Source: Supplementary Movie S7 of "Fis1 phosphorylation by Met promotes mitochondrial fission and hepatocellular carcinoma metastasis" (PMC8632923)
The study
The authors work with human liver cancer cells in culture and ask whether the receptor tyrosine kinase Met has any influence on mitochondria, and whether the outer mitochondrial membrane protein Fis1 and its tyrosine 38 matter for mitochondrial shape, division and cell movement.

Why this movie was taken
It is one of a set of four live recordings of Huh7 cells lacking Fis1 (Fis1−/−) that were given back empty vector, normal Fis1, Fis1 Y38E (mimics phosphorylation at residue 38) or Fis1 Y38F (cannot be phosphorylated there). This one is the Y38F cells. It is a single greyscale panel showing labelled mitochondria; the exact label is not stated for this movie (the methods describe mitochondria stably marked with mCherry in Huh7 cells). The methods give one image every 15 s, 200 times, with 7 slices over 3 µm, but this file has only 20 frames, so its real frame interval is unsure. No clock or scale bar is printed.

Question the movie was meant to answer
What do the mitochondria look like in these cells, and how often, if at all, do they divide during the recording?

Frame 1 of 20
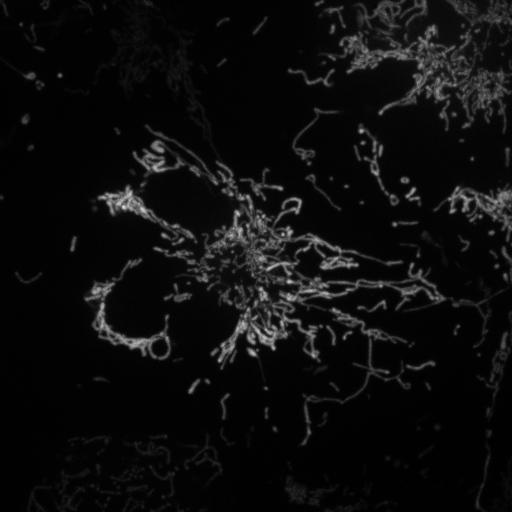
The mitochondria in this Huh7 cell form a largely tubular network, which suggests that fusion is at least keeping pace with division. Thin mitochondria crowd into a central mass, probably around the microtubule-organising centre. From there, long and sometimes branched tubules run outward in bundles, as expected if they are strung along microtubule tracks. Some tubules curl into hooks or closed rings, and short rods and dots lie detached in the periphery, so the population is not one continuous network. Parts of neighbouring cells also hold threadlike mitochondria.

In mammalian cells, mitofusins and OPA1 join mitochondria, while Drp1 assembles on the outer membrane and constricts them, often where ER tubules cross. Mff and MiD49/51 are the main Drp1 receptors; Fis1 sits on the same membrane, but its contribution varies with cell type and condition. Here the only Fis1 is Y38F, which cannot be phosphorylated at residue 38. The experiment therefore asks whether division needs that site, presumably as a target of Met signalling.

Long tubules would fit infrequent division, but a single frame gives shape, not rate. The short pieces could be recent division products or long-standing fragments, and some may be tubules leaving the imaged slices. A convincing division would need one tubule to narrow, break and leave two ends that move independently.

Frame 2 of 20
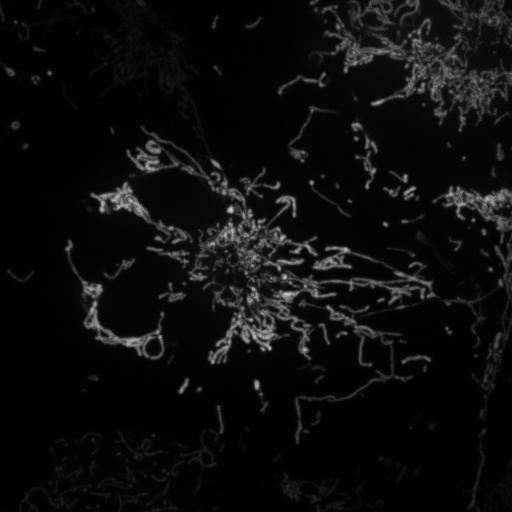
The network is remodelling quickly while its overall layout holds, so Y38F mitochondria are long but not static. From the curved peripheral bundle that carries the closed ring, a thin tubule now reaches outward where none was visible before, and its tip meets a short rod that lay isolated at that spot. A motor probably drew the tubule along a microtubule, as the kinesin KIF5B does in other cells [PMC7478960]. Tubule and rod look continuous, a candidate fusion, but contact alone would look the same.

At the same end of the bundle, a strand that appeared attached now lies free across a clear gap. That makes it a candidate division, although two touching mitochondria could simply have slid apart, and no constriction was captured.

On the opposite side of the cell, the long branched tubule has lost its apparent link to one upright segment and now meets another. Division plus fusion could produce this, but so could sliding or a shifted crossing. The ring persists, so it is a stable shape over this interval. Separation can therefore occur with Y38F, but two frames give no rate.

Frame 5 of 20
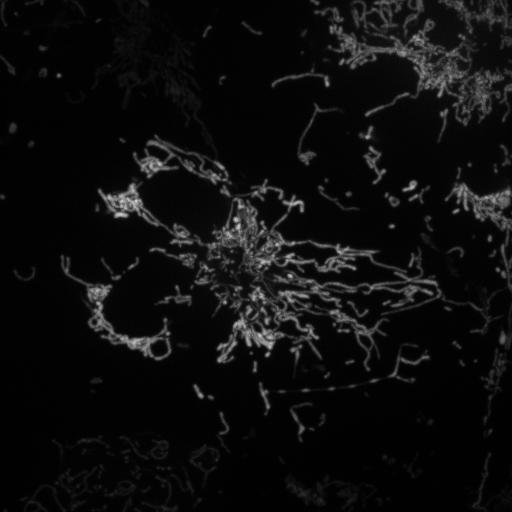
Both sides of the balance now show in this cell: Y38F mitochondria separate and also make new contacts, so the network stays tubular while its connections change. The clearest candidate division is in the hollow beside the ring-bearing bundle. The strand that had come free of that bundle stretched into a shallow curve, then split at frame 4 into two pieces whose gap persists, with a small spot of mitochondrial signal left inside it. No crowded neighbours confuse the view. The break lies where the thin part met a thicker, folded part, however, so two abutting mitochondria could have parted, and a thin bridge could escape detection.

The rod met by the bundle's outward tubule stays with its tip as a small fork, which makes that join more convincing.

The long peripheral tubule has parted from its descending end segment and now reaches another short mitochondrion. At its other end, a formerly free rod has joined the branch and stayed joined, a probable fusion. The tubule's shaft is now thin, straight and beaded. Tension from motors could produce such pearling, as could constriction; beads alone are not divisions.

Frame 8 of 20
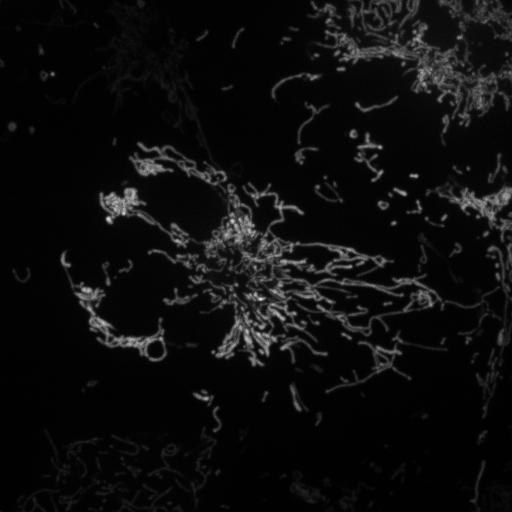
The long peripheral tubule let go at its tip and recoiled as one piece, instead of dividing at its beads. Its free end drew back toward the branch point while the shaft became thicker and smoother, so the beading was probably reversible pearling of a membrane under tension. Its contact with the short mitochondrion was therefore brief: either the two only touched, or they fused and divided again at the junction.

From the same branch, a thin tubule has extended the opposite way, probably pulled by a motor along another track. Strands from the central bundle now meet this branch, and nearby a peripheral strand that had ended freely appears continuous with a tubule from the centre. Both are candidate fusions, though overlap within the slices could mimic them.

The pair in the hollow remains separate, which strengthens that division. Y38F thus seems to permit some division, while extension, retraction and new contacts dominate this interval.

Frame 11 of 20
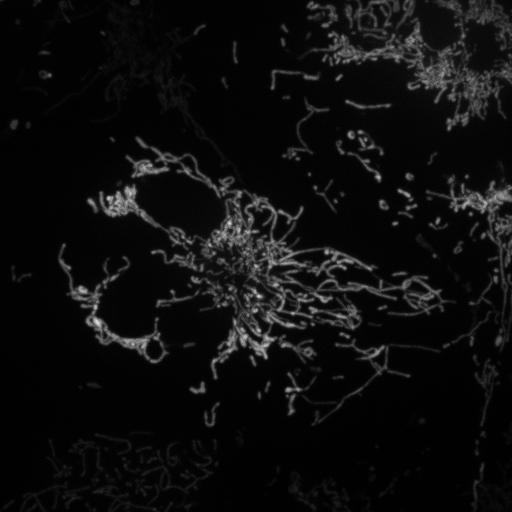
Y38F mitochondria are still breaking and rejoining connections, but the break with the clearest recoil undoes a recent join. By frame 9 the lower strand of the outward array had let go of the central tubule it had just met. The central tubule coiled up, the strand drew back, and the gap persists at frame 11. Such recoil suggests that both were under tension. Since each had ended freely before they met, release of a contact, or a brief fusion followed by division, fits better than scission of one long tubule.

In the hollow, the split pair now forms a branched arm that appears continuous with the ring-bearing bundle. Mitofusin- and OPA1-driven fusion is possible, but the join is new and may be only contact. If real, it shows how products of division can return to the network and keep it tubular.

The peripheral tubule extended again, became beaded, then smoothed without falling apart, supporting reversible, tension-linked pearling. A thin strand now links it to short mitochondria nearby. A strand that had met its branch stays there while its inner end lies free of the central bundle, so mitochondrial material may have passed from bundle to branch.

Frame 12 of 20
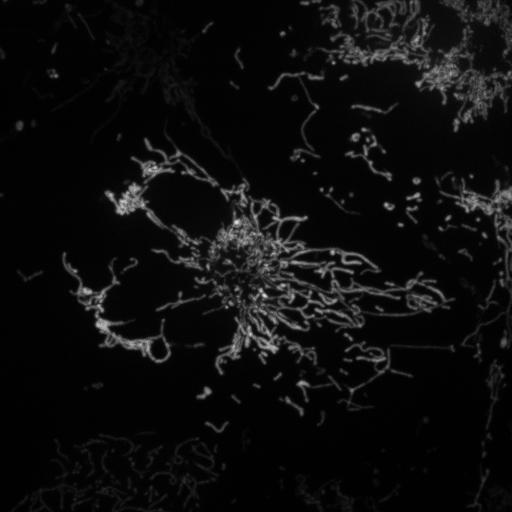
Mitochondria keep trading partners, and part of the join in the hollow has already opened. The curled branch of the rejoined arm now lies free across a clear gap, while the other branch still meets the ring-bearing bundle. The curled piece therefore either only touched the arm or fused briefly and divided again. From a dense knot in the same bundle, a tapering tubule now reaches into the hollow, probably drawn out by a motor.

The outward shaft of the long peripheral tubule stays thin and straight, as if pulled from its end. A short rod now lies at its tip, perhaps left there by the strand that faced the tip and has drawn back. The lower limb of the branch has bent back and lost its link to the short mitochondria. In the outward array, the lower strand again reaches the central bundle, which suggests repeated contact. Between this cell and its upper neighbour, two formerly separate tubules now meet, a candidate fusion. Separation remains possible with Y38F, but much of this rewiring could be reversible contact rather than division.

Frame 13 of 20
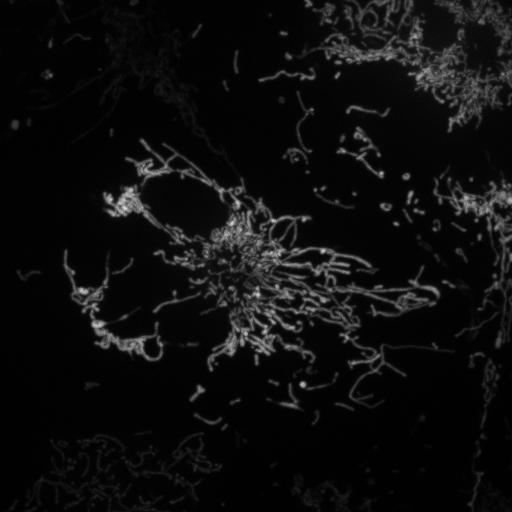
Another apparent fusion has come undone: the two tubules that met between this cell and its upper neighbour now face each other across a gap. They may have only touched, or fused briefly and then divided.

In the outward array, the lower strand has let go of the central bundle again, and its inner end now meets a short rod that had drifted beside it, giving a hooked outline. Because this strand has met and left the bundle before, repeated contact fits better than division. The looped end itself has drawn into a compact hairpin.

In the hollow, the tapering tubule has lengthened, with a swelling now partway along its thin shaft. A motor probably pulls a thin membrane thread ahead of the bulkier matrix. On the long peripheral tubule, the short rod from the tip now lies partway along the shaft and the tip reaches past it, so the tubule seems to slide by without fusing.

Its branch again appears joined to a central strand, while a mitochondrion below now ends in a bright, round bulb, perhaps local swelling or coiling. Y38F mitochondria still separate, but many joins and breaks reverse too quickly to count as divisions.

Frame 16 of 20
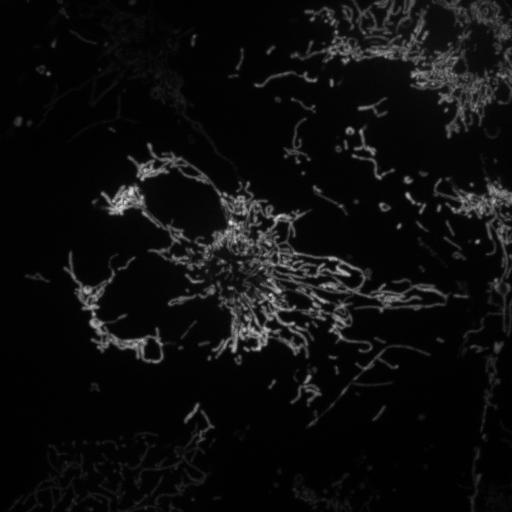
A tubule between this cell and its upper neighbour gives a strong candidate division. It was a single thin tubule with a bright knot at its upper kink; at frame 15 it parted just below the knot, and by frame 16 the gap had roughly doubled while both pieces changed shape independently. Nothing crowds it, although a mitochondrion folded over the knot could have slid off. It could belong to either cell.

Elsewhere pulling and recoil reshape tubules. The long peripheral mitochondrion has swung its extension around: its outward shaft bowed back while the limb below the branch straightened into a long, fine, beaded thread, still continuous with its branches. Motors probably shifted the load to another microtubule track. Its repeated join to the central strand has opened again, leaving that strand with a free hook, so reversible contact looks likely.

In the upper outward bundle, a tubule that ended freely has curled round and now appears to meet the strand below, a new candidate fusion. In the hollow, the tapering tubule has retracted, which suggests that motor pulling is reversible. The bright bulb persisted, then gave way to short, curled tubules; local coiling fits better than lasting swelling.

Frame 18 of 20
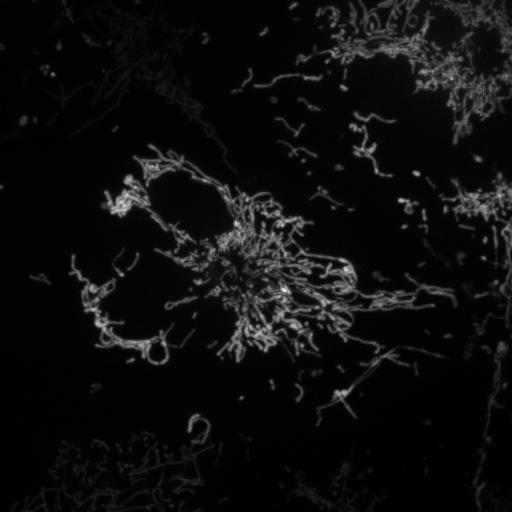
Several links open over this interval and stay open long enough to be seen apart. At the far end of the outward array, the bend that had joined its upper and lower strands broke at frame 17; the lower strand now ends short of the hooked upper one. Since the bend was smooth and continuous before, this is a good candidate division. The tubule that parted between this cell and its upper neighbour has drawn farther apart, which supports scission there.

In the hollow, the arm has detached from the ring-bearing bundle and lies free beside its former partner piece, while the stub on the bundle has folded into a small loop. The same arm has joined and parted before, so a failed contact remains possible. A loop-tipped tubule has also lost its visible link to the central mass.

The curled peripheral mitochondria have moved onto the long beaded thread, where they form a bright junction, and one limb of the thread now lies alongside its shaft. Motors probably brought these tubules together, but crossing cannot be distinguished from fusion. The ring persists, smoother and rounder. Y38F thus remains compatible with occasional division within a mostly tubular network.

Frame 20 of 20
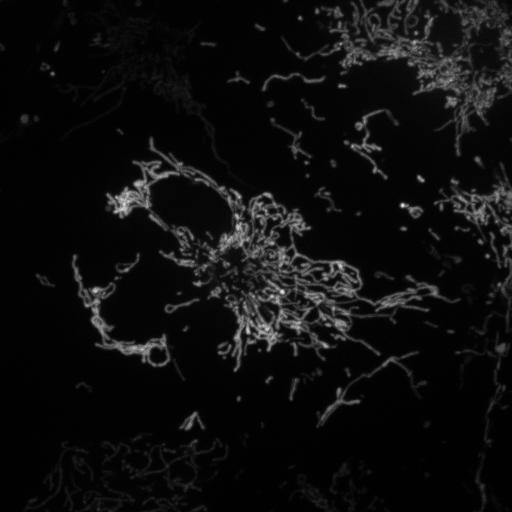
The long peripheral tubule gives another candidate division. At frame 19 its fine outward thread lay free of the branch point and farther out, which fits scission of a stretched tubule. A short, thick arm already lay beside the base of the thread, however, so an overlapping mitochondrion sliding off would look similar. By frame 20 the thread cannot be followed with certainty; a bulb-ended tubule farther out may be it. The remaining shaft relaxed into a smoother tube, and the bright junction below it opened into a simple fork, so the brightness there came mostly from crowded, overlapping tubules.

The array strands stay open at their former bend, and the tubule between this cell and its upper neighbour stays divided, although its lower piece now looks continuous with the cluster below. In the hollow, the detached arm and its former partner now meet end to end and curl into a small loop with a tail. Both are candidate fusions. The loop-tipped tubule stays free.

The recording thus ends with the network still largely tubular and the ring intact. Y38F mitochondria probably divide occasionally, without net fragmentation. Whether division is slower than with normal Fis1 requires matched recordings.

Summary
In cells, mitochondrial shape reflects fusion by mitofusins and OPA1, division by Drp1, and motor pulling along microtubules. In this Huh7 cell, whose only Fis1 is Y38F, mitochondria form a dense central mass with long tubules radiating outward. That layout lasts from frame 1 to frame 20, while connections change throughout. At frame 4 a strand beside the ring-bearing bundle split in two, and by frame 5 a peripheral tubule had stretched into a beaded shaft, which recoiled by frame 6 without breaking at its beads. A strand of the outward array met the central bundle at frame 8, recoiled at frame 9, and met and left it again at frames 12 and 13, so this looks like repeated contact. At frame 15 a tubule between this cell and its upper neighbour parted, and its pieces drew apart until frame 19. At frame 17 the bend at the end of the array opened and stayed open. At frame 20 the network was still mostly tubular. Only frame numbers can be given: the real interval is uncertain, so neither speeds nor rates in minutes can be calculated.

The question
The movie answers partly. It answers clearly on shape: mitochondria are mostly long, often branched tubules with some short pieces and rings, without net fragmentation (frames 1, 12 and 20). Division is probably occasional. The best candidate is the tubule between the two cells (intact at frame 14, apart from 15 to 20), which could belong to either cell. Next come the array bend (open from 17 to 20) and the split beside the ring-bearing bundle (apart from 4 to 10, then touching again at 11). The thread that left the peripheral branch at frame 19 is weaker, because follow-up is short. I would count a few candidates, none proven, since sparse frames hide constriction and overlapping tubules can slide apart. The movie therefore gives no reliable frequency.

In the companion movies, the empty-vector, normal Fis1 and Y38E cells also keep many tubular mitochondria in the frames sampled, so shape alone does not set this cell apart by eye. Those files hold 37, 120 and 67 frames and change less from one frame to the next than this one does. The cause could be a different frame interval, different motion or more haze, so division counts per frame cannot be compared between them. Whether Y38F reduces division needs several cells per condition at a known, equal interval.

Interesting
First, the long peripheral tubule became beaded when stretched and smooth when relaxed (frames 5, 6, 10 and 11). This could be tension-driven pearling, which need not lead to division; a recent review describes frequent, reversible pearling, triggered by calcium in some systems [PMC13627768]. I am fairly confident in the reversibility, less so in the cause. Faster imaging with labelled Drp1 and a calcium sensor, plus microtubule depolymerisation, would test it.

Second, many joins opened within a few frames (8–16). They could be transient "kiss-and-run" fusions or mere contacts; I cannot tell which. In HeLa cells, fusion soon followed by division was one of several common sequences [PMC3359327]. Matrix-targeted photoactivatable GFP would show whether contents mix.

Third, thin tubules were drawn out repeatedly, and most retracted whole (frames 12–16), while one thread may have detached (frame 19). In other cells, pulling on such a tail can itself drive division through DRP1 and MFF [PMC10998583], a route that might need little from Fis1. That is a guess here; the same pulling in cells lacking Mff would test it.

Fourth, mitochondrial bundles curve around large, smooth hollows that persist from frame 1 to frame 20. I am confident that mitochondria are largely excluded there, but unsure why: a nucleus, a vacuole or space outside the cell would all fit. DNA, membrane and microtubule labels would distinguish these.

